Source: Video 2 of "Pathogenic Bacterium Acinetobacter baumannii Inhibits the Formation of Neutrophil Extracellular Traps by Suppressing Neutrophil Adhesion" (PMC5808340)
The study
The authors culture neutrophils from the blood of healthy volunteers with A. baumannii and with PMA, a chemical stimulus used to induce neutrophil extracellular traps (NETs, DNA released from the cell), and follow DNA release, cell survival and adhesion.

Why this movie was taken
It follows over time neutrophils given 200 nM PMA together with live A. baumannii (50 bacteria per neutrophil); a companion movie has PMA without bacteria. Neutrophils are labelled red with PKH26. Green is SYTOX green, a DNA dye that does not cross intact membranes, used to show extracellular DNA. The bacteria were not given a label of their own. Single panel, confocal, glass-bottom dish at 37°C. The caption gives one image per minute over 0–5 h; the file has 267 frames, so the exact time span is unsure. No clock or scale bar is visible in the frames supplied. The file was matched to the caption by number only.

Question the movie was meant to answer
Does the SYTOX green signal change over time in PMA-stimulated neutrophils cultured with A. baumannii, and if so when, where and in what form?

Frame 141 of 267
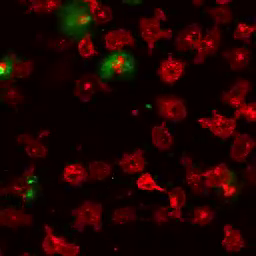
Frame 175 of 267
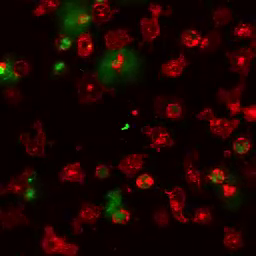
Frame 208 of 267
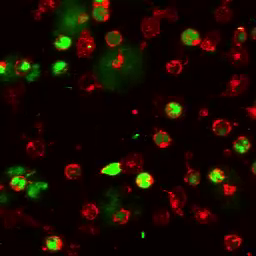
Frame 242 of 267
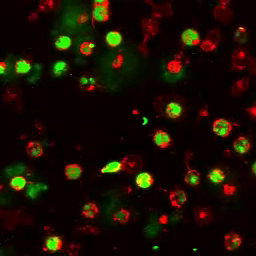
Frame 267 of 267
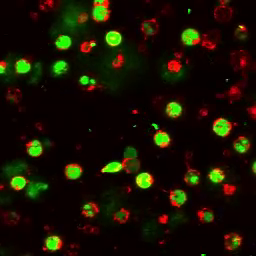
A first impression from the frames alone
Chromatin swells and the membrane fails, but most neutrophils never expel the DNA. Seen: most dying neutrophils lose their arms, become spheres with dark compartments, admit SYTOX and then keep the stained DNA inside a PKH26-labelled rim to the end. A minority are unstained in one frame and have DNA outside them in the next, before the body stains. Established: in PMA-induced NETosis, chromatin decondensation and rounding normally end in rupture and release. Inference: permeability and chromatin expulsion look like separable steps here, with small-pore leakage in the retainers and one large breach in the ejectors. A. baumannii may favour leakage by changing the cortex, adhesion or protease activity. Some PMA-alone cells also retain DNA, so the proportion is the possible novelty rather than the state itself.

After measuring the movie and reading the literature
With bacteria, leaky neutrophils mostly keep their DNA
White blood cells given a NET-inducing chemical alone usually become leaky and then burst, but in the single movie with live Acinetobacter 22 of 33 scored dying cells kept their stained DNA inside until the recording ended.

Neutrophils treated with PMA normally decondense their chromatin, round up and burst, throwing DNA out as NETs. The reader proposed that, with live A. baumannii, most dying cells instead become leaky and keep their DNA, while a minority burst before staining. What is untested comes first: there is one field per condition, no z-stack and no chromatin marker, so neither cause nor mechanism can be tested.

Both forms are present. Of 33 scored SYTOX-positive bodies, 22 filled from frames 154-257 and showed no expulsion by the end, with a median of 74 frames of follow-up. Eleven burst, six of them with at most one frame of detectable staining. Four further detections were not scored; if all were bursts, 22 of 37 were retained.

The control changes the meaning. In PMA alone, filling is the usual prelude to bursting: 18 of 20 scored bursts followed 7-117 frames after the body began to stain. Retainers and ejectors are therefore not shown to be two kinds, and nothing here measures pore size. Five main-movie bodies also filled and then expelled DNA within 5-11 frames, one with an uncertain lag, and three persisted as bright spheres that look like retainers.

What differs is how often filling leads on to expulsion. Because cells filled later with bacteria, I compared them by time since filling. At 20 frames the groups were alike (81% not burst versus 71-77%). At 80 frames an estimated 81% had not burst with bacteria, against 24-37% in PMA alone, depending on ambiguous control cells (log-rank p = 0.0005-0.006). Unequal follow-up alone does not explain this, but hand scoring, donor, focus and field effects remain open. A. baumannii without PMA gave no such wave of filled cells.

The likeliest account is that these cells still become permeable late but the release step fails or is slow. Necrosis of NET-blocked cells is a serious rival, because some retained nuclei stay lobed and DNA is stated to stay inside in necrosis.

The paper prints the filled spheres in Figure 2A, does not discuss them in the text read, and concludes that cell death was inhibited. Its survival and LDH tests are at 3 h, about frame 160; 20 of 22 retained bodies began filling later. The nearest opened paper describes swelling, rounding and rupture after PMA. One key paper could not be opened. What remains new is the retained fraction with A. baumannii, in one movie: a new case of a known kind that needs replicates.

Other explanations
1. Necrosis or secondary necrosis of cells whose NETosis was blocked (about 25%). For: some retained nuclei keep separate lobes; PMC5423591 states that DNA remains in cells in necrosis and apoptosis. Against: many bodies are homogeneous spheres like pre-burst bodies in PMA alone. Not separable here.
2. Delay and right-censoring as the whole explanation (about 15%). For: filling starts at frames 154-257; control lags reach 117; no difference at 20 frames. Against: 17 of 22 followed 60 frames or more, log-rank p = 0.0005-0.006. A slower second step remains possible.
3. Out-of-plane clouds or field/focus difference (about 10%). For: single plane, one field each. Against: clouds in the same movie are readily seen when they form.
4. DNA degraded or dye depleted, hiding clouds (under 5%). Against: clouds from frames 39 and 127 dim but persist.
5. Display artefact or splice: no duplicates or jumps; saturation affects bright bodies, not onset timing.

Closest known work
NEAREST OPENED: PMC6138659, Neubert 2018 (passages). Same: PMA NETosis with swelling, rounding, then rupture (t2 about 82, t3 about 116 min), a held phase before rupture as in Video 1. Differs: in the passages read rupture follows a point of no return; no bacteria-linked population staying filled. Left as new: the higher retained fraction with A. baumannii (22 of 33, one field).
PMC5808340 (source, opened): same movie; reports less NET release and weaker adhesion, prints but does not discuss the filled cells.
PMC6781793 (2019, opened, passages): PMA-induced NETosis occurred on non-adhesive PLL-g-PEG, against poor adhesion alone; no bacteria. The source's own poly-HEMA result points the other way.
PMC5423591 (opened, passages): ionomycin makes membranes porous early and DNA leaks slowly; DNA stays within cells in necrosis and apoptosis. Permeability preceding DNA exit is thus known.
PMC7132277, Thiam 2020: could not be opened; a real risk to any novelty in 'separable steps'.
PMC10307625, PMC10657445 (NINJ1; abstracts only): permeabilisation and rupture in other deaths; analogy only.
PMC5496873 (abstract only): neutrophils engulf and kill A. baumannii; no PMA retention in the abstract.

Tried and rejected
Two fixed classes (retainers v ejectors): rejected, since 18 of 20 control bursts and five of 11 main bursts (one uncertain) were preceded by filling. Censoring as full explanation: Kaplan-Meier and log-rank, not sufficient, though curves do not differ at 20 frames. Splices or duplicates: none. 'Unstained until burst' as weak-signal illusion: measured; five of six at baseline, 216 slightly raised. Automatic ring trace for ejection: ambiguous where clouds overlap, so events were checked by eye. Unscored main detections: 49, 167, 178, 179.

